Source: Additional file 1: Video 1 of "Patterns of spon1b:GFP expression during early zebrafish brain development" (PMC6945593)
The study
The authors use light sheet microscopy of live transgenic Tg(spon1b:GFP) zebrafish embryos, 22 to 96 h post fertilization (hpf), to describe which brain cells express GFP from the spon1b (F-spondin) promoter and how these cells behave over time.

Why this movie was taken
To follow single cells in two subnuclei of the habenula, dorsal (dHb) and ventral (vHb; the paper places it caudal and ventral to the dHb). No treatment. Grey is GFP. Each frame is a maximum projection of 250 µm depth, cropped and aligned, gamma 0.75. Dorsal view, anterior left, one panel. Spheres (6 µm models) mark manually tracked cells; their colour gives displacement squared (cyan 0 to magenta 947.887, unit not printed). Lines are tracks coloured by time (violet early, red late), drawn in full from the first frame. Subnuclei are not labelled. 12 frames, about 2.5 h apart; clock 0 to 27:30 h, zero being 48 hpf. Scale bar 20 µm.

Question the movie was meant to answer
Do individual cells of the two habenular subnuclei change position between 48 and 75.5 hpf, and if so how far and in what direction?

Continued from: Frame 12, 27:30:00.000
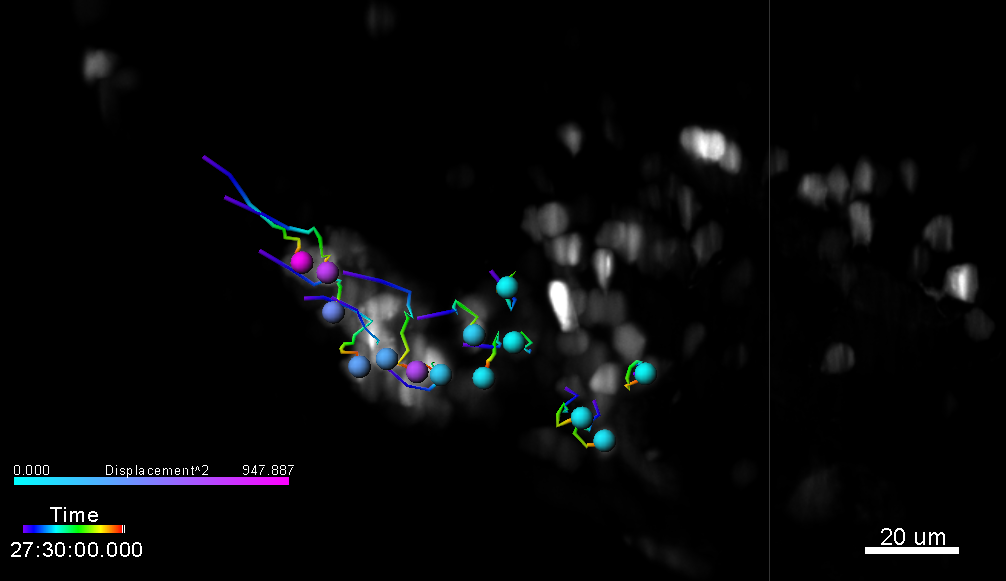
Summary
The habenula relays forebrain signals through dorsal (dHb) and ventral (vHb) subnuclei. Here the rostral curved band, probably dHb, is reshaped while the caudal trio, probably vHb, stays more local. Four slow cells between them could belong to either. In the first 2.5 h the band cells moved about 4-9 µm, mainly caudally, but untracked neurons shifted about 5 µm and isolated cells, some far caudal, about 10 µm the same way, so much of that step may be shared tissue movement or alignment. The surroundings then nearly stopped while the band kept moving: its two rostral-most tracked cells were about 14-15 µm from their starts by 7:30 and 22-23 µm by 15:00. From 7:30 to 20:00 the band also compacted. Mid-band neighbours took opposed steps, which fits local rearrangement. After 20:00 the rostral pair moved mainly sideways, ending 27-31 µm from its starts. The vHb cells wandered and ended about 2.5-9 µm away. GFP reports spon1b promoter activity, but its brightening and dimming cannot be separated from changes in depth or overlap, and it does not show what F-spondin does.

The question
Partly answered. Tracked cells change projected position, the probable dHb more than the probable vHb. Comparing 0:00 with 27:30, rostral and mid-band cells end about 13-31 µm away, and the slow cells behind them about 4-13 µm. The band's direction is mostly diagonal: the rostral-most cell moves about 21 µm caudally and 23 µm sideways. Two vHb cells move about 7-9 µm, largely toward the same side, and one about 2.5 µm. Frames 7:30, 15:00 and 20:00 show the dHb slowing. The squared displacements coloured on the spheres match the in-plane distances, so if that scale counts depth the larger moves were mostly within the plane. Unlabelled subnuclei, only three confidently caudal cells and shared movement leave subnucleus averages and active migration unresolved.

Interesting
1. The rostral band compacts: its rostral-most tracked cell and a mid-band cell near its caudal end lie about 58 µm apart at 0:00, 55 at 7:30 and 38 by 20:00, then stay at 36-38. This could be nuclear condensation. I am fairly confident of the projected change, less of the cause; the in-plane match makes strong foreshortening less likely. Three-dimensional tracking with all nuclei labelled would exclude it.

2. Two mid-band cells approach from about 21 µm apart at 0:00 to 5 µm by 20:00, then stay close. Selective adhesion or crowding could bring them together; they may also lie at different depths. Confidence is moderate. Sparse membrane labelling would reveal contacts and protrusions, and perturbing adhesion would test cause.

3. GFP is much dimmer in the band and around the vHb at 27:30 than at 15:00, with a sharp fall in the last 2.5 h, while one neuron beside the habenula remains very bright and far caudal cells change little overall. Bleaching or an exposure change acting equally everywhere is therefore unlikely; growing tissue depth, local imaging loss or cell-type differences in promoter activity remain, so confidence in any one cause is low. A constitutive second reporter and timed spon1b in situ hybridization would test this.

